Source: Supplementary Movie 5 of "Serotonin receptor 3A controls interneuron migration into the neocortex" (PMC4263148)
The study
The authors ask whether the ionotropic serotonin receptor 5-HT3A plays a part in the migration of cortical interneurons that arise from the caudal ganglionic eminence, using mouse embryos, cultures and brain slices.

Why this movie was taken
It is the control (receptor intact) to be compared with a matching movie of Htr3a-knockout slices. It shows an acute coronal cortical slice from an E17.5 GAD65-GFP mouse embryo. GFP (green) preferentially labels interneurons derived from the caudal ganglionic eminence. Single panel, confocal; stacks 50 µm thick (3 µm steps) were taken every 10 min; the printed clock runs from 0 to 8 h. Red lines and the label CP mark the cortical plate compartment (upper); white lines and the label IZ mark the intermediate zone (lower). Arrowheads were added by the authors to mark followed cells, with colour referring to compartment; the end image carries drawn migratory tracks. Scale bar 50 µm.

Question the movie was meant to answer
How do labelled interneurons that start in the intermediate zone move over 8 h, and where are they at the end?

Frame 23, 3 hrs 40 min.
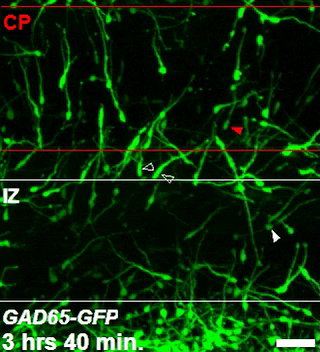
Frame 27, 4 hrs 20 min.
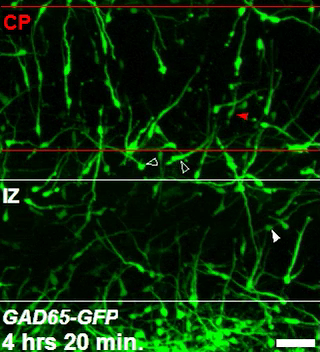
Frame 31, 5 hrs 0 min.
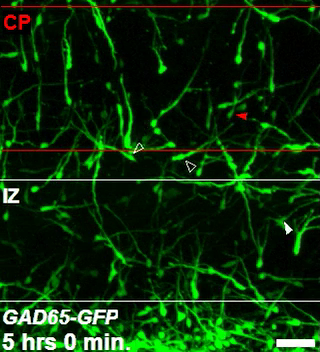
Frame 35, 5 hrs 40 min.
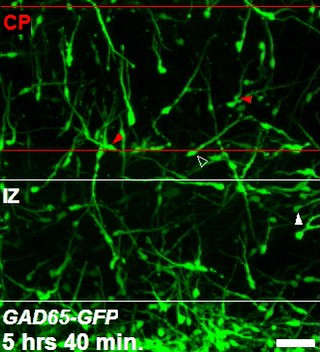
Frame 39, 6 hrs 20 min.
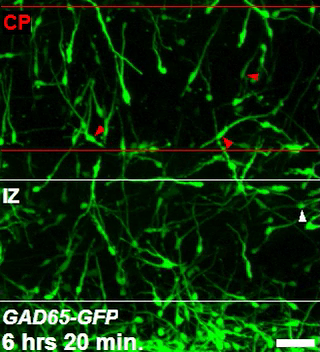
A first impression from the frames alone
A climbing interneuron may choose its branch by meeting another neuron's inward-growing process. Seen: a thin process grows inward from the upper border of the intermediate zone. By about 3 h 50 min its tip lies beside the upward branches of the deep forked cell. In the same period one branch of that cell seems to lengthen and thicken along this line while the other shortens. Its soma then climbs the line by about 4 h 40 to 5 h. The left arm of the later 'fork' coincides with the inward process, and the cell goes on along the other arm as the inward process fades, after about 5 h 30 min. Inference: the winning branch may have been captured by or fasciculated with an opposing interneuron process, so selection would be contact guided and not purely internal. Part of the apparent thickening and re-forking may be two cells overlapping. This offers another reading of the branch-choice account in the notes.

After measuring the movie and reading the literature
Apparent branch capture is two neurons crossing
In the one event examined, what looked like a young neuron choosing a branch after meeting another cell's process is two neurons overlapping in a flattened image: one climbs along its own process past the other cell's, while the second turns sideways; whether any of them touched cannot be told.

Two tests this claim needs cannot be run: whether the processes touch (the file is a flattened 50 µm stack) and whether branches survive more often with contact (there is one event). What follows concerns one event in one movie.

The first reader saw real structures but joined them wrongly. A thin process does grow inward from the star-shaped convergence, at roughly 32 µm/h between frames 11 and 24, until its tip lies beside two upward processes from the deep edge. A soma then climbs, and the inward process disappears from its tip end after about frame 33.

The central claim, that one deep forked cell chose between two branches, fails. The shafts are separate peaks from frame 22 to 29, and by frames 29-31 each has its own soma. E climbs; F turns right. F's shaft brightens overall rather than shortening; only its thin upward twig is lost. Ownership of the shafts before frame 28 is inferred, because their bases merge.

Nor did E climb the inward process. In 11 of 11 frames (28-38) its soma stays within 2 px of its own process as traced at frame 24. It lies 8-12 px from the inward process before the crossing, 0-3 px around it and 6-17 px after. The thickening is on E's own shaft, below the crossing.

A finer check went partly against me. From frames 27 to 34 a thin twig lies between the inward process and E's right arm. At frame 31 it is as bright as that arm; then it fades. If it is E's, E did drop a branch, the one nearer the inward process. The lower inward process also shifts 2-5 px toward E at frames 33-36, and its tip seems to end on E. A touch is therefore possible. Capture is still unlikely, because E left by the arm farther away.

For F, the inward tip meets the shaft in frame 24 and a side branch leaves the same spot at frames 24-25. About 21% of intermediate-zone area lies within 2 px of a labelled process, so such meetings are common in projection. Side branches arise about once an hour in MGE interneurons anyway (PMC7642122). The knockout movie shows similar crossings but yielded no scorable events.

The parts of the paper read, including Figures 3 and 4 and Supplementary Figure 5, do not treat branch choice or contact between interneurons. Contact-dependent turning is published for radial glia (PMC1950908). I conclude that the branch capture is a projection artefact, with touch itself untested.

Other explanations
(1) The inward process captures E's winning branch (first reader): about 5%. For: E's soma is 0-3 px from it at f30-34; the inward process bends toward E at f33-36. Against: 8-12 px apart before and 6-17 px after; E leaves by the arm farthest from it, and the twig nearest it is the one lost.
(2) One deep cell with two branches in f20-28: about 5%. Against: two somata at f29-32.
(3) Touch or adhesion between E and the inward process with no effect on E's route: about 35%. For: the bend and the tip ending on E. Against: no depth, and twig, arm and process blur together there.
(4) A contact effect on E's later small fork, with the twig beside the inward process lost: about 10%. The twig's owner is uncertain.
(5) Contact triggers F's side branch: about 7%. For: the inward tip reaches F's shaft near (263,270) in f24 and the branch leaves (262,271) at f24-25. Against: n=1; a faint peak already near (269,275) at f24; 21% (16-28%) of intermediate-zone area lies within 2 px of a labelled process and 47% within 5 px.
(6) Contact repulsion, the inward process withdrawing from E: about 10%. Withdrawal shows from about f34, some 2 h after first meeting; onset is hidden at f24-33.
(7) Drift, bleaching or display: under 2%.

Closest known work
Nearest: PMC7642122 (opened, passages). MGE interneurons repeatedly extend and retract leading-process branches, by growth-cone splitting (1.83 per h) and interstitial side branches (1.18 per h). Same: F's side branch and lost twig, and E's small later twig, are of this kind. Differs: MGE cells; no contact with another interneuron in the passages read. What is left as new: only the untested chance that another interneuron's process triggers such a branch.
PMC1950908 (opened, passages): interneurons before and after contact with radial glia; 73% continue uninterrupted, 11.2% turn back; one ascending cell uses then leaves a glial strand. Same idea, glial partner, contact shown in one optical plane.
PMC4396449 (opened, passages; review): a repelled branch collapses and another is stabilised (citing Martini et al. 2009, not opened). The cue there is chemical.
PMC3236753 (opened, passages): migration directions; nothing on contact returned. PMC4060955 (opened): no match. Contact repulsion of Cajal-Retzius cells is recalled only (search in a check did not retrieve it).

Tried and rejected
Automatic tip detection beyond f22: saturates at the path end and from f24 cannot separate the tip from E and F, so read by eye. Backward tracking of F before f31 jumped onto E; a local-peak list replaced it, and F's f29 soma is by eye. Thickening as summed overlap with the inward process: rejected. My own first statements that the inward process stays unmoved and that E has no losing branch: withdrawn after a check. Movie 6 as a contact-outcome control: too crowded. Skeleton junction counts mix branches and crossings, so not used as a contact rate.

